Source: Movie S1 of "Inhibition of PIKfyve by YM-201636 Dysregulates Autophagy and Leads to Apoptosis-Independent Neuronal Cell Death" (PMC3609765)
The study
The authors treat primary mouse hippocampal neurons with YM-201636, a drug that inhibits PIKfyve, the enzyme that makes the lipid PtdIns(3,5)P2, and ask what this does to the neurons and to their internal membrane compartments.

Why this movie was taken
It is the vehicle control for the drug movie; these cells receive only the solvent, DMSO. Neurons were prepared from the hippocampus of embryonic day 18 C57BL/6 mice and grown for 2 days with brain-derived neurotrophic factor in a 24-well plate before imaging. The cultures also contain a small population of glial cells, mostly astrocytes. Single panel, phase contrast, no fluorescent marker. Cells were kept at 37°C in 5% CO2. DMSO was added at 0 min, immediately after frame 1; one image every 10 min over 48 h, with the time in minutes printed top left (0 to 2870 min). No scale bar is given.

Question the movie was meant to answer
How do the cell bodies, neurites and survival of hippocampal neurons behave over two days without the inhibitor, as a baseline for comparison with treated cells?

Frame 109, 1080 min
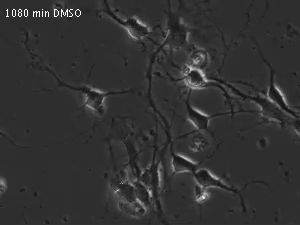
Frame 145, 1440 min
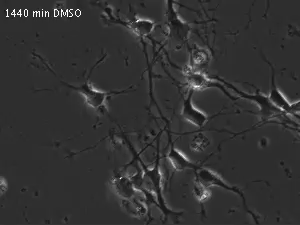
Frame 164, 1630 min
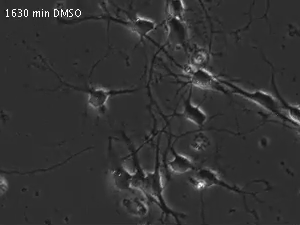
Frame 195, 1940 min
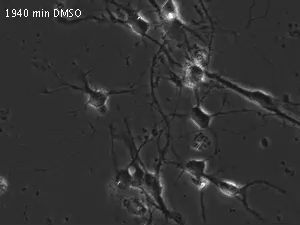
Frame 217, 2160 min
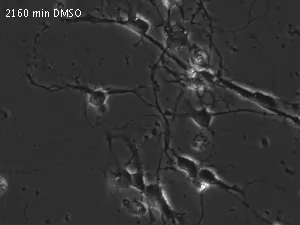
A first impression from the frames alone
A neurite with no visible connection to its cluster stays intact for almost six hours, then is lost within one 10 min interval. Seen: the neurite advances behind a growth cone. From about 1560 min its near end is no longer visibly joined to the cluster. The remaining segment keeps nearly the same shape at 1630, 1640, 1720, 1800 and 1880 min, and the notes record it as continuous at 1910 min and in fragments at 1920 min. A thin neurite in the same area was lost just as abruptly at 1430 to 1440 min. Established: severed axons stay intact through a lag and then fragment quickly. Inference: this may be spontaneous severing followed by a Wallerian-like programme in an undamaged, solvent-only culture. If so, neurite self-severing is part of the baseline and has to be subtracted from any drug effect. A link to the cluster too thin to see, an owner outside the view, or peeling off the substrate remain possible.

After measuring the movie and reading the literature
Sudden neurite loss follows the video's refresh cycle
A thin nerve-cell process in a control culture seems to come loose, sit unchanged for hours and vanish in one step, but the stillness and the sudden loss come from a video file that reuses old picture blocks between full refreshes every 24 frames, so its real time and manner of loss cannot be read from this movie.

Two tests come first because they limit the claim. Whether the neurite stayed joined to the cluster could not be proved: by eye it reaches the process at the cluster's edge at frame 170 (1690 min), and its link score beats five quiet windows, but 14% of 300 random windows, some holding debris or another strand, score as high. And the moment of real loss cannot be recovered from this file.

The reader saw a thin neurite that seemed to lose its join near 1560 min, keep its shape for almost six hours and break up within 10 min, and suggested spontaneous severing followed by Wallerian-like degeneration. That sequence is displayed, in 1 of 1 neurite. The stillness and the timing are not biology.

The movie is refreshed in full every 24 frames, with change spikes at 11 of 11 expected frames. Between refreshes most blocks along the strand hardly change, and 99-100% of pixels there are unchanged in most frames from 174 to 192. The boundaries between frozen and changing pixels peak on a 16-pixel grid in both movies. The neurite's constant shape is therefore mostly an old picture carried forward. The two abrupt losses in the finding, frames 145 and 193, are both refresh frames, and the kymograph switches there. The gap stops on a block edge at x=96 and jumps to the next, x=80, at frame 192, so it is probably an artefact too.

The pattern is wider than this strand. Thin-strand block losses on refresh frames number 33 of 61 in this movie and 12 of 13 in the drug movie, although refreshes are 3.7% of the frames counted; gains number 6 of 48 and 2 of 17. Against a simple reading, 28 of 61 losses appear off refresh, and 14 of 33 refresh losses recover within 12 frames, so refreshes also blur thin lines. Blocks within a frame are not independent. For this strand, refresh 169 kept it strong while refreshes 193 and 217 both drew it weak, so a real loss or thinning did occur between about 1690 and 1920 min.

Residue on its path, and a faint line near it at frames 217 and 241, fit retraction with a trail or thinning; fragmentation is not excluded. All of this is inference. The paper's Methods and Figure 1 give only net neurite length and death. The nearest opened paper, PMC11742042, concerns truly cut neurites. No baseline severing should be subtracted from the drug effect on this evidence; the uncompressed images would be needed.

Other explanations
1. Spontaneous severing, lag, Wallerian-like fragmentation. For: residue stays on the path; the join is not statistically proven. Against: by eye joined at 1690 min, 1 frame; stillness is frozen pixels; abruptness is a refresh. No marker. About 0.04.
2. Retraction or thinning leaving a fine trail (the real event beneath the artefact). For: faint line near the path at 193, 217 and 241. Against: no retracting tip seen; untested. About 0.55.
3. Refresh blur: the full refresh drew a thin line weakly. For: 14 of 33 refresh losses recover. Against for this strand: refresh 169 kept it at 6.0 (x=48-64) whereas two later refreshes, 193 and 217, gave 0.5 and 1.8. As sole cause about 0.05; some contribution likely.
4. Whole strand peeling off. Against: residue on the path. About 0.1.
5. Focus or stage shift at 193: no shift above 0.3 px, sharpness about unchanged. About 0.02.
6. Repeated frames: 0 duplicates. About 0.01.
Probabilities 2 and 4 concern the real event; artefact timing is separate.

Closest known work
Nearest opened: PMC11742042 (passages), axotomised human neurites, with mitochondrial shape change by 6 h and clear swelling and fragmentation only afterwards. Same: the lag-then-fragment pattern invoked. Differs: real cuts and vital dyes; no cut or break is established here. PMC8512397 (passages): visible encoding artefacts in compressed video; same kind of cause, not microscopy. Abstract only: PMC7611775 (Wallerian-type loss without axotomy after mitochondrial impairment) and PMC3316703 (retraction of neuronal processes by astrocyte integrin). What is left as new: nothing biological; only the count that losses cluster on refresh frames in these two files.

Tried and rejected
Drift, focus and duplicates at frame 193: not the cause. Dating the loss within frames 170-192: not possible in frozen blocks. Link test: five hand-picked quiet windows favoured a join, 300 random windows did not confirm it, so that claim was narrowed from shown to seen by eye. Excluding the busy x=96 column did not change the loss result (29 of 48). Recovery test: showed refresh blur in 14 of 33 losses. Spike detection in S2 also flags many other frames, so there the cycle rests on losses, not on spikes. Residue or regrowth at 217 and 241: not settled. Reading the codec header: no source file available.

